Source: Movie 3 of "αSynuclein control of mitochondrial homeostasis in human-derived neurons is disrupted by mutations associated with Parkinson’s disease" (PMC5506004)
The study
The authors grow human neurons from pluripotent stem cells, overexpress αSynuclein, either wild-type or with one of two mutations found in familial Parkinson's disease (A30P or A53T), and examine the transport and shape of mitochondria in axons.

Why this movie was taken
It is the representative recording for the A30P mutant, in a set of four that also covers a control (mCherry-transfected), wild-type and A53T. The living neuron was co-transfected with A30P αSynuclein and mito-GFP, a GFP carrying a mitochondrial-targeting sequence, so only mitochondria are labelled; αSynuclein itself is not visible. Single panel, shown with mitochondria dark on a white background. One frame every 3 s for 150 s; the printed clock runs from 00:00 to 02:30 (min:s). Scale bar (black, top right) 10 µm. Such movies were turned into kymographs to track each mitochondrion. No label says which end of the image lies towards the cell body.

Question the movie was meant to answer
How do individual mitochondria behave over time in the axon of a neuron overexpressing A30P αSynuclein: do they move, in which direction and how steadily?

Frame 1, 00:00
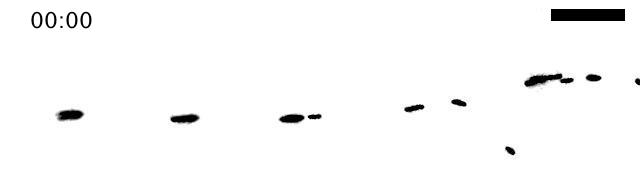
A human neuron distributes mitochondria along its axon to supply ATP and buffer calcium far from the cell body. Axonal microtubules normally point plus-end outward, so kinesin-1, coupled through Miro and TRAK adaptors, carries mitochondria toward the tip, while dynein–dynactin brings them back. In other neurons, many axonal mitochondria sit docked, partly through anchors such as syntaphilin, and the moving ones run, pause and sometimes reverse. This experiment asks how they behave under excess A30P αSynuclein, a mutant whose membrane binding is weakened in other work. Mito-GFP reports only the organelles, so the protein, the tracks and the axon's outline stay unseen.

At the start, about ten mitochondria trace the course of what is probably one axon across roughly 85 µm. Most are short rods of about 2–4 µm aligned with its path, as expected of organelles held along microtubules in a narrow process. Three larger ones sit about 15 µm apart, the third with a small neighbour. Farther along, an elongated body of about 5 µm could be one mitochondrion or several overlapping. One small mitochondrion lies off the line, probably in a branch or another neurite. A single frame cannot separate docked from moving organelles, and with the cell body's side unknown, anterograde and retrograde cannot be assigned.

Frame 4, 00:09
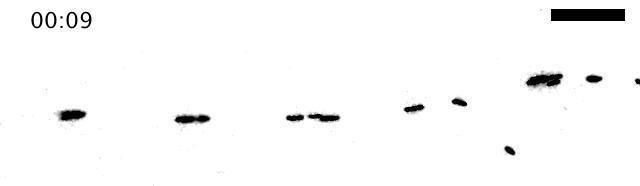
Motor-driven transport is running in this axon: one mitochondrion has passed another that stays put. The third large body, which I counted as one organelle, was at least two overlapping: a rod about 2.5 µm long stays behind while another of similar length leaves toward the elongated cluster. It covers about 5 µm in 9 s, roughly 0.6 µm/s and fastest in the middle, as expected for kinesin or dynein on microtubules and too directed for diffusion. It overlaps the small neighbour, then emerges beyond it with both intact, so they passed, probably on separate tracks, rather than fusing.

The second body has lengthened in the same direction and now shows two lobes, probably another mitochondrion pulling out of an overlap, though stretching or early fission could look similar. At the elongated cluster, a small mitochondrion moves the opposite way, about 1.8 µm net with a slight backstep, and now overlaps its large neighbour. The other rods hardly move, suggesting docking.

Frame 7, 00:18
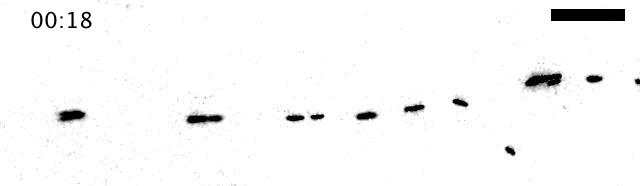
Transport here is saltatory. The mitochondrion that had passed its small neighbour first paused beside it, advancing only about 0.2 µm in 3 s, then ran about 3.2 µm in the next 3 s (roughly 1 µm/s) and another 1.6 µm in the last 3 s. It kept its direction and its length, and the neighbour stayed in place, which supports passing rather than fusion. The pause could reflect motors detaching, opposing motors balancing, or crowding beside the neighbour; the movie cannot tell these apart.

The second, two-lobed body nearly stood still for 6 s, then moved about 1.3 µm the same way in 3 s, both ends together. I suggested that one organelle was pulling out of an overlap, but nothing stays behind, so it is more likely one long mitochondrion or a linked pair.

The small mitochondrion at the elongated cluster has stopped, still overlapping its neighbour. The others hold position, strengthening the case for docking.

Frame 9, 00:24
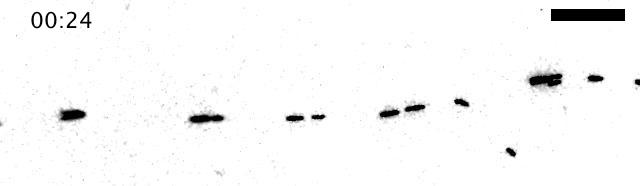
The moving mitochondrion keeps its direction but slows as it nears the next resident rod. It covers about 1.8 µm in the first 3 s and 1.3 µm in the next (roughly 0.6, then 0.45 µm/s), keeping its length and ending less than 1 µm short of that rod. Its motors have therefore stayed engaged without a reversal. In zebrafish sensory axons, stationary mitochondria act as roadblocks that raise the chance of slowing and pausing (PMC6579510), so crowding near the docked organelle could explain this, but its speed varied before too and ordinary fluctuation remains possible.

The two-lobed body has all but stopped after its short advance, so it too moves in bursts. At the elongated cluster, the small mitochondrion still lies alongside its larger partner, and the pair's ends waver by no more than the jitter between frames, so nothing there shows further sliding. The remaining rods also hold within that jitter, consistent with docking. A faint signal at the edge of view, behind the first large body, may be another mitochondrion arriving.

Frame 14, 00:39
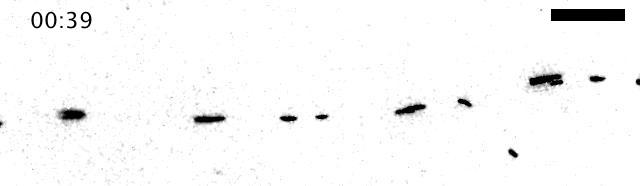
The mover pauses, then restarts in the same direction. It stalls behind the next resident rod for about 12 s, creeping about 0.5 µm at most, part of it shared drift. In the last 3 s it advances about 1.7 µm (roughly 0.6 µm/s) and overlaps the resident by about 40% of its length. Its motors have therefore re-engaged without reversing, though the cause of the stall is unseen. The resident has not been pushed along. Whether the mover is passing on a separate track, is being held by the contact or is fusing cannot be told from the overlap alone.

The rod it originally left behind is not firmly docked: it creeps about 1 µm the opposite way while its small neighbour stays behind. At under 0.1 µm/s, this may reflect intermittent or opposed motor pulling.

The two-lobed body draws in its trailing end by about 0.5 µm while its leading end holds, so it shortens from about 4.7 to 4.3 µm. That reopens the possibility of two overlapping mitochondria, though one could be contracting. The cluster barely changes.

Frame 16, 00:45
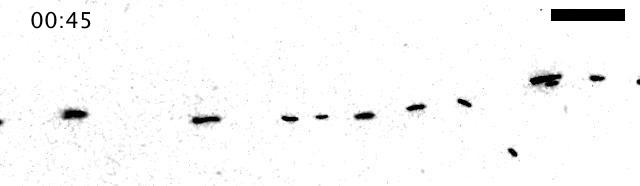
The moving mitochondrion has reversed: it never passed the resident rod, and now runs back along the stretch of axon it had crossed. It withdraws about 1.3 µm in the first 3 s, then covers about 4.2 µm in the next 3 s, roughly 1.4 µm/s and its fastest run so far, ending about 3.5 µm short of the small neighbour.

Such a run is too long and directed for recoil or diffusion, so opposing motors have probably taken over; in reconstituted transport, one TRAK adaptor can recruit both kinesin-1 and dynein–dynactin (PMC10011603). Mixed microtubule polarity is possible, and whether meeting the resident triggered the switch is unknown. Both rods keep their lengths and the resident stays put, which excludes lasting fusion and makes a swap of identities unlikely, but brief content exchange would be invisible here.

The two-lobed body keeps shortening, to about 3.9 µm, now mainly because its leading end draws back about 0.6 µm; two mitochondria sliding into overlap would explain this as well as contraction. At the elongated cluster, the small mitochondrion starts sliding along its partner toward the docked rods, about 0.6 µm. The rod left behind has stopped creeping.

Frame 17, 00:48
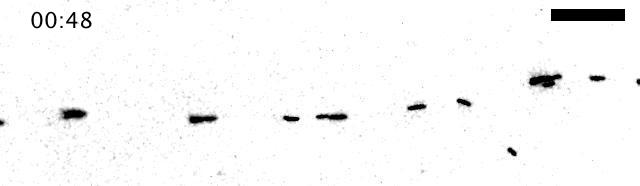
The reversal is a sustained run: the mover covers another 3.8 µm or so in 3 s (about 1.25 µm/s), bringing the return to roughly 9 µm in 9 s. The motors now in charge therefore keep hold of their track, which weakens a brief backstep as an explanation. The return is also faster than most of the outbound trip, which was broken by pauses. This fits a stable switch in the dominant motor, probably between kinesin and dynein, though which one drives each direction is still unknown.

The mover now meets the small neighbour it passed earlier, lying end to end with a slight narrowing at the join. The neighbour has not been pushed, so it still behaves as docked. Contact alone does not show fusion; whether the mover stalls or passes will be more informative.

The two-lobed body slips back by about 0.4 µm, both ends together, so it moves as well as shortens. At the elongated cluster, the small mitochondrion slides a little farther, about 1 µm in 9 s, so it is not docked to its partner. The other mitochondria hold position within the jitter.

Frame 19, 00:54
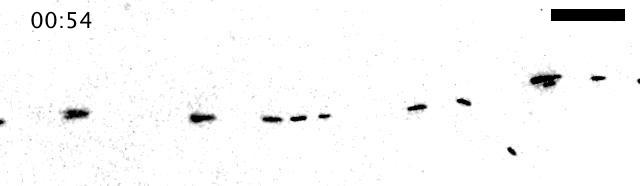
The reversed mitochondrion stays under one set of motors and passes both organelles in its way. It clears the small neighbour without pausing, then merges in outline with the rod it left at the start and emerges beyond it. It covers about 9 µm in 6 s, close to 1.5 µm/s and the fastest stretch yet. The return now totals some 18 µm in 15 s and has carried it past its starting place, so the switch in dominant motor looks stable.

Three separate organelles remain, and their lengths (the mover about 2.6 µm, the rod nearer 2.2 µm) favour passing over fusion or swapped identities, though a swap with the rod is not excluded. If it is passing, the rod shifts about 1 µm the opposite way, undoing its earlier creep. That argues against pushing; its own motors or a shifting microtubule could be responsible. The small neighbour holds firm, consistent with docking.

The two-lobed body has stopped retreating but shortens further, to about 3.5 µm from 4.7 µm half a minute ago. A docked rod keeps its length over the same time, so fading of the label does not explain it; overlap of two mitochondria or contraction could. The other docked mitochondria stay put.

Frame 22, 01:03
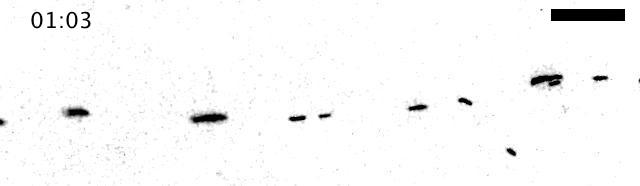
The returning mitochondrion's motors keep pulling until it reaches the two-lobed body, where its run stops. It covers about 3.8 µm and then 4.1 µm in successive 3 s steps (about 1.3 µm/s), bringing the return to roughly 26 µm in 21 s. In the last 3 s it makes no net progress: the free end of the merged outline slips back about 0.5 µm. As at the earlier resident, the halt coincides with contact, so crowding, a tether or a shared track could be stalling it, though it passed two others freely.

Just before contact, the two-lobed body drew in its near end by another 0.5 µm, to about 3.2 µm. The joint outline, 4.5 then 5 µm, is shorter than both lengths combined, as expected for partial overlap; fusion cannot be excluded until they separate.

At the elongated cluster, the small mitochondrion reverses and slides about 0.6 µm back along its larger partner, away from the docked rods. It has stayed a distinct body throughout, so the two overlap without fusing, and it shuttles instead of staying docked. The others remain docked.

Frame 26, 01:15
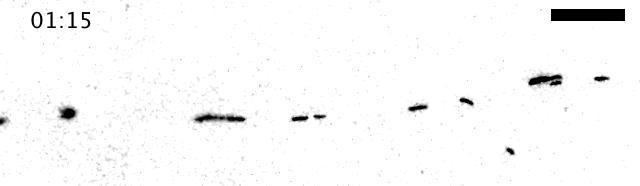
The halted mitochondrion has probably reversed a second time, but only for a short step. In the first 3 s, the merged outline grows from about 5 to 6.8 µm on the side the mover came from (roughly 0.6 µm/s), then holds. It now resolves into segments of about 4 and 2.5 µm with a narrowing between them. The shorter one matches the mover, so it has probably slid out of overlap and stalled end to end with the two-lobed body. Lasting contact like this would permit fusion, but the narrowing gives no evidence of it.

The first large body shifts away from the two-lobed body and becomes compact. It first moves about 0.5 µm at unchanged length; then, in the last 6 s, it shortens by about a third, from about 3 to 2 µm, as its near end draws in by more than 1 µm, and its outline rounds up. It could be contracting, tilting out of the focal plane, or be two organelles sliding into overlap. A stress response to A30P is not shown.

The small neighbour, until now apparently docked, creeps about 0.7 µm toward the nearby rod, so its anchoring permits slow movement. The other mitochondria stay put.

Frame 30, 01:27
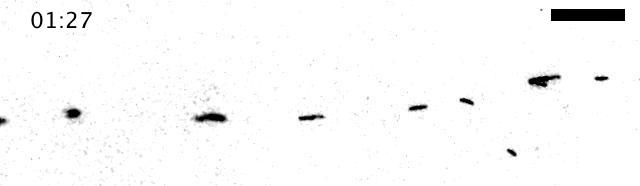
The mitochondrion halted at the two-lobed body has reversed again: it slides back into overlap instead of escaping. The joint outline shortens from about 6.8 to 4.9 µm in the first 3 s (roughly 0.6 µm/s) as its free end draws in, holds for 6 s, then loses another 0.6 µm while its far end stays fixed. Shuttling over about 2 µm probably reflects opposing motors trading control, or a tether limiting travel. Fusion with contraction is possible, but overlap explains the shortening more simply.

The rod left behind at the start creeps about 0.9 µm toward its small neighbour in 6 s, then stops against or slightly over it. The neighbour's far end barely shifts, so it is not being pushed.

At the elongated cluster, the small mitochondrion slides about 2 µm along its partner in two steps until they overlap, so "cluster" here includes a mobile organelle. The first large body stays compact and creeps about 0.7 µm toward the two-lobed body, which makes focal drift alone an insufficient explanation. The remaining rods stay docked.

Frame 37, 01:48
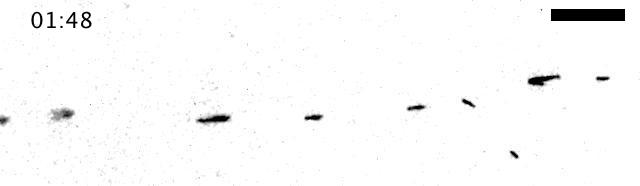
The small mitochondrion at the elongated cluster slides the whole length of its partner and briefly pokes out beyond it. It keeps moving toward the docked rods, shows about 0.8 µm past the partner's end by 01:39, then draws back within 3 s and stays overlapped. It is therefore neither fused nor free: opposing motors or a tether may be pulling it back.

The first large body, almost still for 15 s, re-extends in the last 6 s, away from the two-lobed body and against its earlier creep. Its far end advances about 1 µm per 3 s (roughly 0.3–0.4 µm/s), and the near end follows by about 1 µm. Length recovers from just over 2 to about 3 µm, so the compaction was reversible, probably overlap or tilt rather than lasting fragmentation. Motor pulling would suit the direction. The organelle also looks dimmer, but its total signal stays about the same, so the GFP has mostly spread over a longer outline, with some defocus possible.

The rod left behind has slid further over its small neighbour: their joint outline shrinks from about 3.5 to 2.6 µm within 6 s, then shortens little more. Passing is unfinished, and fusion cannot be excluded.

The shuttling mitochondrion stays overlapped with the two-lobed body throughout, a long pause. The other rods stay docked.

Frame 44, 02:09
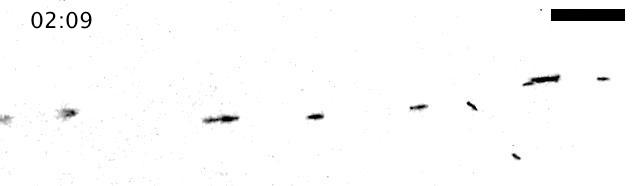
The long contact at the two-lobed body gives way to another short slide. Its joint outline first shortens from about 4.6 to 4.0 µm, then lengthens to about 5 µm in a single 3 s step by 01:57, almost entirely on the side the mover came from (roughly 1 µm, 0.35 µm/s), and holds. A thin part about 2.5 µm long now adjoins a denser one, probably the two-lobed body's exposed end next to the region where the organelles still overlap. Partial separation argues against complete fusion and fits opposing motors or a tether limiting travel, though reshaping of one joined organelle could look similar.

At the elongated cluster, the small mitochondrion again slides about 1 µm out of overlap toward the docked rods, mostly in the last 6 s (about 0.2 µm/s). This second emergence on the same side strengthens overlap over fusion.

The rod and its small neighbour stay merged, so fusion there remains open. The first large body stays near its new place and keeps fading. The docked rods fade too, so bleaching accounts for at least part of this and dimness alone is not evidence of damage. The other rods move only with a slight shared drift.

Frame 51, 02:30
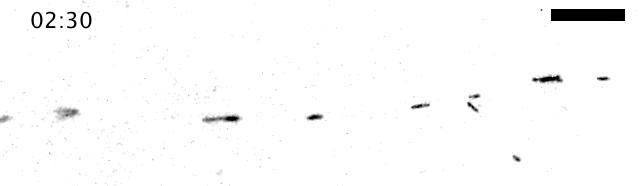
The small mitochondrion at the elongated cluster switches from shuttling to sustained motor-driven transport. It first slides fully back over its partner by 02:15, re-emerges by about 1 µm at 02:18, then breaks free: roughly 4 µm in 6 s, then about 3 µm in 3 s (near 1 µm/s). It slows to about 0.3 µm/s beside the next docked rod. The hesitant start suggests that a tether gave way or that one motor set won a tug-of-war. It leaves as a separate body about 1.5 µm long while its partner keeps about 3.7 µm, so the earlier merger was overlap rather than lasting fusion.

It heads the same way as the first mover's return run. The two-lobed body and the rod–neighbour pair stay merged, and the others stay put.

Over the movie, two of about ten mitochondria made long runs, with pauses and one clear long-range reversal. Without the cell body's side or the control, neither polarity nor an A30P effect can be assigned.

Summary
An axon distributes mitochondria by balancing motor-driven transport along microtubules, probably by kinesin and dynein, against docking. Of about ten mitochondria here, most kept their places, aligned with the axon and creeping at most. One ran about 15 µm toward the elongated cluster in bursts (00:00–00:39), passing a small neighbour and pausing for about 12 s behind a resident rod. By 00:45 it had reversed, and it returned about 26 µm at roughly 1.3 µm/s, passing two organelles and stopping at the two-lobed body by 01:03. There it probably shuttled over about 2 µm, still merged in outline at the end. A small mitochondrion at the cluster slid back and forth along its partner from 00:39, poked out beyond it at 01:39 and 02:09, then escaped after 02:18 at about 1 µm/s, in the direction of the first mover's return. The two-lobed body shortened by about a third from 00:30 to 00:57. The first large body compacted by 01:15 and re-extended by 01:48. The rod left behind slid over its small neighbour from 01:27, and they had not separated by 02:30.

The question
The movie answers this partly. Most mitochondria are stationary or creep; two make long runs. Movement is saltatory: the first mover advances with pauses (00:09–00:39), reverses (00:39–00:45), then runs back more steadily (00:45–01:00). The second shuttles over 1–4 µm for most of the movie before leaving (02:18–02:30). Both relative directions occur in the first mover, but anterograde and retrograde cannot be assigned because the cell body's side is unknown. Identity is ambiguous whenever outlines merge, especially at the two-lobed body after 01:03. In the paper's control, wild-type and A53T recordings most mitochondria also stay put, and a few move or reverse over short distances; in the wild-type one, a small mitochondrion likewise leaves a longer body and runs off. With one recording each and αSynuclein unseen, none of this behaviour can be attributed to A30P.

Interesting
First, the mover's reversal (00:39–00:45) and later halt (01:03) both coincide with contact with another mitochondrion. Stationary mitochondria act as roadblocks that raise pausing in zebrafish axons (PMC6579510), and might do so here. Confidence is low, because it passed others freely. Kymographs from many axons, with labelled microtubules, could test whether reversals cluster at contacts.

Second, two of the larger bodies shortened by about a third: the two-lobed body from about 4.7 to 3.2 µm (00:30–00:57), and the first large body from about 3 to 2 µm by 01:15, largely recovering by 01:48. Real reshaping, overlap and tilt are all possible. The length changes are fairly certain, because docked rods kept their lengths during the first and the recovery followed the second, but their cause is not. Fast volumetric imaging with an outer-membrane marker would separate these.

Third, the rod and small neighbour shared an ever shorter outline from 01:27 and were still merged at 02:30, whereas the cluster's organelle eventually separated. This could be fusion or side-by-side overlap, and I am unsure which. Photoactivating matrix GFP in one organelle would reveal whether contents mix.

